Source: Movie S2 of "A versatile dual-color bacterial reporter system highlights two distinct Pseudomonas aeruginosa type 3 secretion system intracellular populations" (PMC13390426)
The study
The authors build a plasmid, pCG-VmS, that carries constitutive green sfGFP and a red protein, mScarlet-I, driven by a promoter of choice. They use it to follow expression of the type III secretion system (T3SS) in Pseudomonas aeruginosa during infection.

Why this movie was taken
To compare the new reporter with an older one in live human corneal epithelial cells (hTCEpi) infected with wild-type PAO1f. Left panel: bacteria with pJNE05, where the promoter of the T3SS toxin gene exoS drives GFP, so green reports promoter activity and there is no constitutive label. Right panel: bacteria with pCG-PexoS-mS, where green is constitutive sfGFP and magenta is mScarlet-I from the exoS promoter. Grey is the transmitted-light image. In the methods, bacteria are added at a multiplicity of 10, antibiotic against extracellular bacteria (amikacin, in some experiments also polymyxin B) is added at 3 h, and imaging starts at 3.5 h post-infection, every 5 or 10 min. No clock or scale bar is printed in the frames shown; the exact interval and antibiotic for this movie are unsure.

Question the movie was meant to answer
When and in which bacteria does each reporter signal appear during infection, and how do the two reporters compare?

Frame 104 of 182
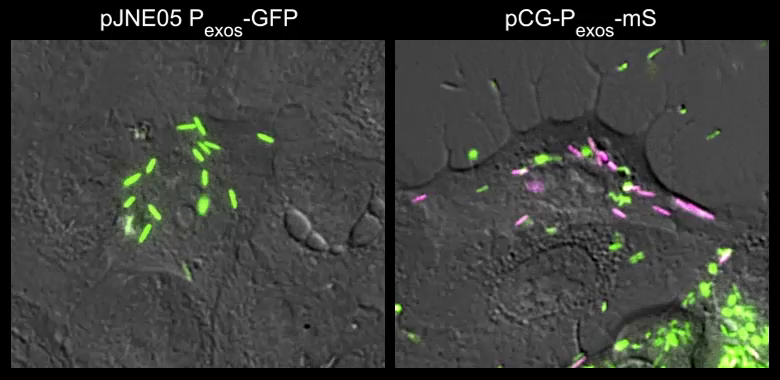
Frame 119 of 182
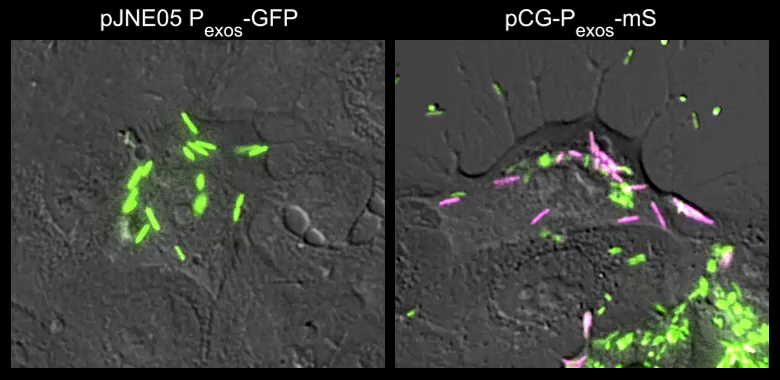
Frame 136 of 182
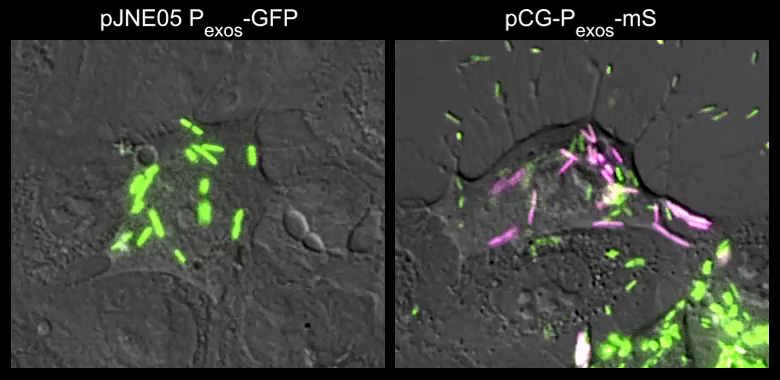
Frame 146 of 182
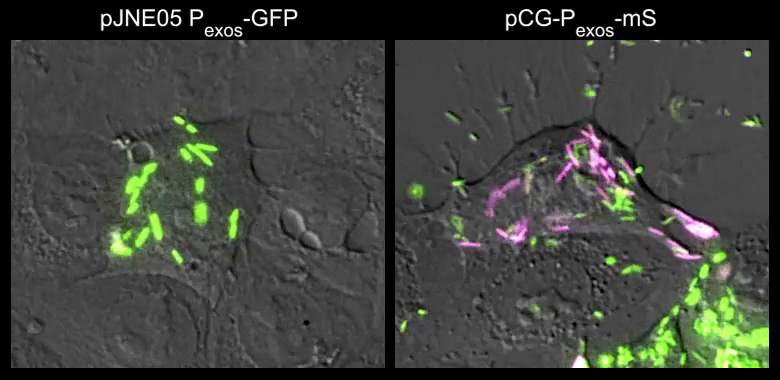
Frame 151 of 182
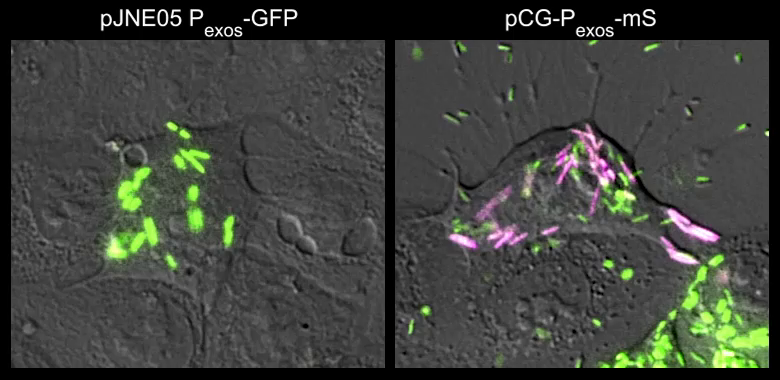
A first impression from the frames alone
Silent bacteria become separate rods among induced ones and stay silent to the end. Round sfGFP-only bodies on the nuclear arc open into thin rods (96-119), and sfGFP-only rods still lie among mScarlet-I-positive rods at 174-181. If they reached the same cytosol, exposure to host cytoplasm is not enough to induce exoS. They could be released as bystanders when induced siblings or host contraction break their compartments. Memory of an off state or a separate surviving compartment could keep them silent. This view does not prove a shared compartment.

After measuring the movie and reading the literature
Freed quiet bacteria: one turns on later
In one infected corneal cell, three of three followed packets of bacteria with a toxin promoter off opened into separate rods beside bacteria with it on; one object among the freed rods later turned on, others nearby stayed off for as long as they could be followed, and lasting silence was not shown.

Two tests that the claim needs cannot be run here: whether the silent rods touch host cytosol (no membrane or cytosol probe), and whether any single rod stays silent to the end (rods cannot be linked that long). All counts are from one host.

Pseudomonas aeruginosa usually enters an epithelial cell in a vacuole, turns on its type III secretion system, escapes and multiplies. The reader noticed that bacteria with the exoS reporter off also seem to come out and stay off.

The first half holds. Of three green arc bodies followed, three open into thin rods, at frames 96, 106-109 and 126, in a movie of 73 true images, 5 min apart by its legend. Fresh rods mostly have a blue-to-green ratio of 0.29-0.42, inside the early green-only range (95th percentile 0.51). Green-only rods also lie among induced rods at frames 174-179.

The second half is not shown. One object among the first body's rods keeps a ratio of 0.35-0.51 for 45 min, then rises, with one dip, above 1 and stays there; green and red patterns overlap, and the nearby green clump has no trend. Replacement or overlay by a red rod remains possible. Against general conversion, a green-only track at the second body's site lasts 55 min, perhaps 90 if it is the same rods, and green points persist there to frame 176. The third body's rods are lost. So 1 object converts, 1 group does not while followed, 1 is unknown. Because the clump survives, late green rods could be newly shed (inference). Movie S3 also has green rods beside induced ones in one host, but green-only signal is nearly absent after frame 24; that measure is insensitive.

A delay needs no memory of an off state: mScarlet-I matures in about 30 min, and newly ExsA-positive cells need about 90 min more in culture. Negative feedback in intoxicated hosts or a surviving compartment could equally keep some rods off. What opens the packets is untested.

Fig 7B prints stills of this host; the paper reports off and on bacteria in the same cells and expanding off populations, but in the passages read not opening or conversion. The nearest paper, PMC12339937, shows T3SS-on bacteria freeing T3SS-off ones, including delta-exsA, into the cytoplasm; PMC13367040 shows vacuolar off bacteria turning on, with this reporter. Left as new is one wild-type case of green-first opening beside induced siblings, with mixed later fates: modest, and worth a cytosol-exposure probe.

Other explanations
1. Persistently off rods sharing the cytosol (the finder's reading), about 0.22. For: green-only track tp49-60 at the second opening site and green points there to tp70; late green rods; published statement that T3SS-negative bacteria contacting an intoxicated cell stay negative; bistable T3SS. Against: 1 converting object; no track over about 60 min; S3. Untested: compartment.
2. Still enclosed, in flattened, tubular or several vacuoles, about 0.2. For: T3SS-off vacuolar bacteria in cells with cytosolic T3SS-on bacteria are published (PMC9765609). Against: thin, separated, some moving rods. Untested: no membrane marker.
3. Outside or on top of the host, or dead but fluorescent, about 0.05 as the main cause. For: only amikacin is listed; green bacteria persist in the medium. Against: rods come out of followed bodies; the clump enlarges.
4. Display artefact, about 0.03 for green-only status. For the converting object alone, overlay or replacement by a red rod is about 0.25.

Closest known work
Nearest: PMC12339937 (opened). Same: T3SS-on bacteria release wild-type and delta-exsA T3SS-off bacteria from vacuoles of hTCEpi cells into the cytoplasm, where they replicate. Differs: constitutively-on mutant rescuers, rescue assigned mainly to extracellular bacteria, no exoS reporter followed on released wild-type rods. Left as new: in one wild-type-infected host, green-first opening beside induced siblings, with one later conversion.
PMC13367040 (opened in passages): same reporter, HeLa; extracellular ExoS makes vacuolar T3SS-negative bacteria turn positive and exit. Differs: 30 min frames, population scores; no green-first release in the passages read.
PMC9765609 (opened): T3SS-off vacuolar and T3SS-on cytosolic bacteria in one host. Differs: no opening events followed in the passages read.
PMC5930308 (opened): dual-labelled HeLa time-lapse; GFP-negative intracellular bacteria very rare.
PMC13251382 (opened): about 90 min lag in unprimed cells, in culture.

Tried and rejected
Automatic nearest-neighbour tracking: 70 of 115 green and 71 of 118 magenta tracks last one image, so no fate statistics. Fixed-box ratio of the converting object: contaminated by passing magenta rods, replaced by hand-followed points. Extracellular bacteria as a late control: ratio drifts 0.32 to 0.46 and then too few pixels, unusable. Apex ratios of 0.98-0.99 at tp71-72: saturated overlap, not counted as conversion. S3 green-only area: insensitive, used only as weak evidence.

